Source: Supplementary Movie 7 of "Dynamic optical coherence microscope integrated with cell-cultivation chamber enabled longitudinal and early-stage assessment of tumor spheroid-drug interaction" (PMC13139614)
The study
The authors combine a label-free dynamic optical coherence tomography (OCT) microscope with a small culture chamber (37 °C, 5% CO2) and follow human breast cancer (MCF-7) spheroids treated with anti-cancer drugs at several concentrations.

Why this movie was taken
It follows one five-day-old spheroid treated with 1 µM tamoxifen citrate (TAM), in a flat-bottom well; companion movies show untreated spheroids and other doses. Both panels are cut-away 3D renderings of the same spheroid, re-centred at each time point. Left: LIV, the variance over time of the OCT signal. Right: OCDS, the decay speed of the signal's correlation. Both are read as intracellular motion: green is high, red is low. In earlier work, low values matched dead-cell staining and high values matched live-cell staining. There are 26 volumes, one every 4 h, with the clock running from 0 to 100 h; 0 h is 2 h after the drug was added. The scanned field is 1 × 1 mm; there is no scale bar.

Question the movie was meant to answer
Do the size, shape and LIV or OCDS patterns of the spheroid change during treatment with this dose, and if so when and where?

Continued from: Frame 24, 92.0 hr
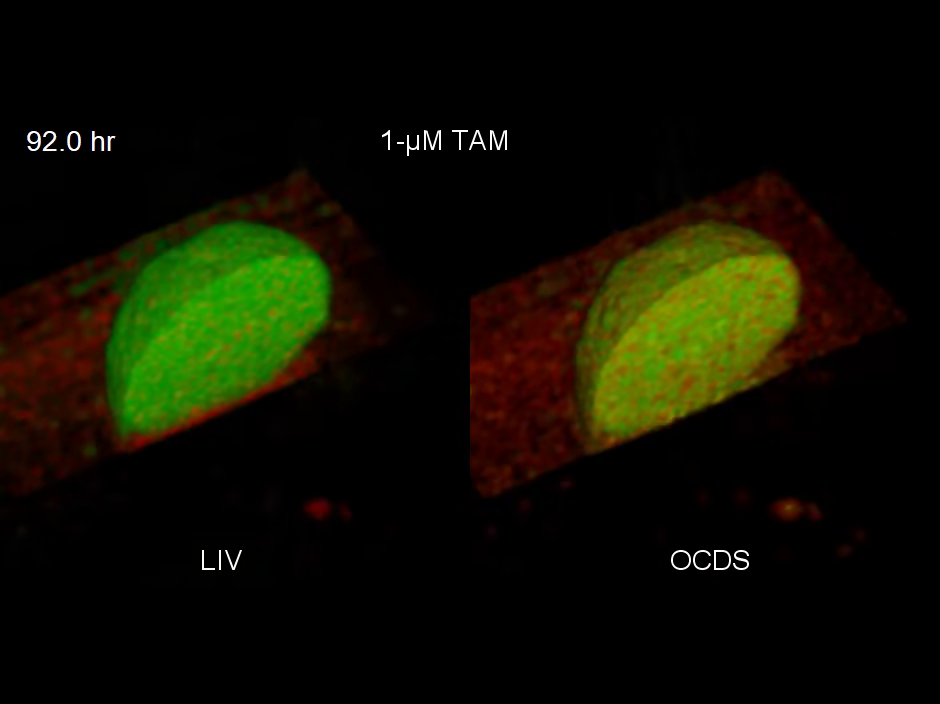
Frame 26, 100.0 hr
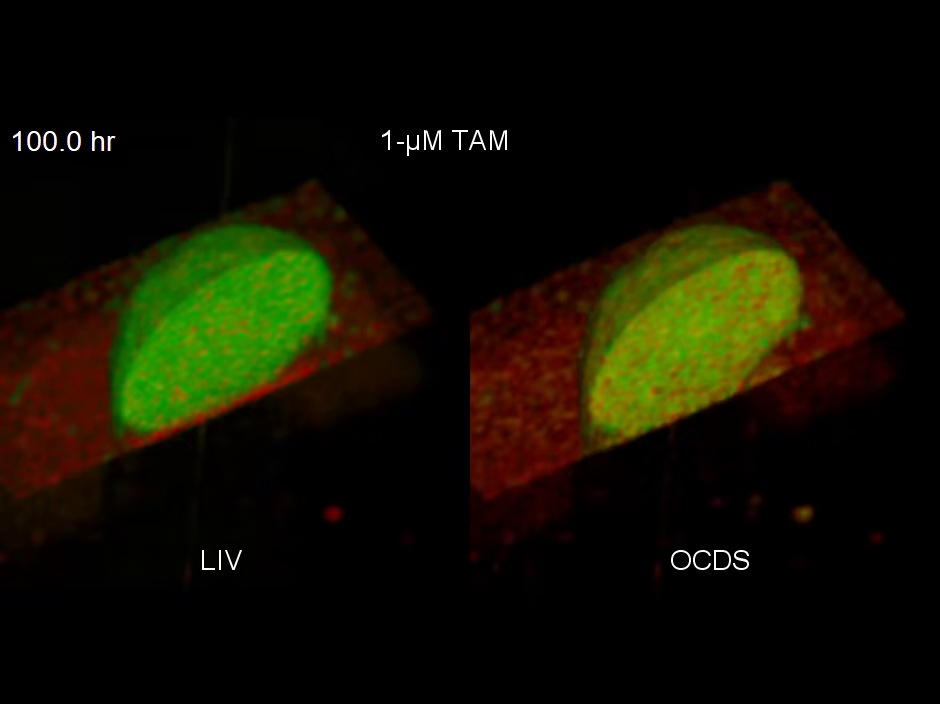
At 102 hours into tamoxifen, the spheroid's cells remain alive by their motion. The outline has not widened since 92 h and the cut face by only 2 to 3%; 8 h is too short to call this arrest.

The LIV cut face is more coarsely peppered with low spots since 96 h, covering about twice the area they did at 92 h. Motion may have slowed in scattered cells, but the floor signal changed in the same volume and earlier peppering came and went. Neither measure shows a dying core or rim, whereas the untreated spheroid ends with a large low-motion core, clearest in OCDS.

On one side near the base, the margin became ragged by 96 h, and small high-motion clumps lie there in both measures at 100 h. A similar body lay beside this margin from 68 to 88 h, so these could be living cells joining the spheroid as well as cells loosening or growing outward; the curved surface elsewhere is fairly smooth.

Over the whole movie, 1 µM leaves a larger, cohesive spheroid without regional loss of motion, which argues against widespread killing or complete early arrest. Growth matched the untreated spheroid to 64 h and lagged slightly afterwards, a hint of partial slowing that needs replicates.

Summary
MCF-7 cells cohere into a spheroid, which oxygen, nutrients and drug enter by diffusion. Living cells use energy to keep their contents moving, and LIV and OCDS read that motion. Tamoxifen competes with oestrogen for its receptor; in other MCF-7 work, 1 µM held cells mainly in G1 and lengthened the doubling time, while cell number still rose for five days (PMC1976853).

At 0 h the spheroid is compact, smooth and active throughout. It remains active to 100 h, with no low-motion core or spreading rim. It is about 15% wider by 24 h, nearly a quarter by 40 h, a third by 64 h and nearly half by 100 h in both measures, with the cut face about a third taller. If both horizontal axes grew alike, volume rose nearly threefold, although the tilted, re-centred view makes this rough. Continued division is the likeliest cause; cell enlargement or looser packing could contribute. The low-LIV basal band comes and goes with the floor signal and is also present under the untreated spheroid, so it is poor evidence of basal death. By 96 h, one margin near the base becomes ragged.

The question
Size clearly changes, from the first day to the end. The untreated spheroid grew equally to 64 h (about a third wider), then gained about 15% more against 9 to 10% here. Shape stays rounded and cohesive, growing somewhat more in width than height, apart from the basal irregularity at 96 to 100 h. LIV and OCDS stay mostly high from surface to centre. LIV low spots increase, seen at 40 h and more coarsely at 96 to 100 h; OCDS mottling varies, and neither forms a lasting regional pattern. The untreated and 0.1 µM spheroids differ: both develop a low-motion core late, from about 72 h in the untreated one. So 1 µM neither kills widely nor stops growth; slight late slowing and an absent core are its only differences here. An earlier cross-sectional study found 0.1 and 1 µM spheroids much like controls (PMC10858208), so both need replicates and measured volumes.

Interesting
First, the late lag behind the untreated spheroid, in the 64 to 100 h frames, could be gradual G1 slowing or variation between spheroids. Confidence is low; segmented volumes of replicates and EdU or Ki-67 staining, with and without added oestrogen, would test it.

Second, the centre stays active while the untreated centre loses motion. Slower cycling may lower oxygen use, the slightly lower height may shorten diffusion from above, or the cut may miss a small core. I am fairly sure of the difference in these cut faces, not of its cause; whole-volume analysis, a hypoxia probe and live/dead-stained sections would help.

Third, a high-motion body lies beside one basal margin from 68 to 88 h and is no longer separate at 92 h; that margin is ragged by 96 h, with small clumps at 100 h. Living cells may be joining the spheroid, loosening or growing outward. I am moderately sure of the change but not its cause; frequent imaging of labelled cells, then E-cadherin and viability staining, could distinguish these.

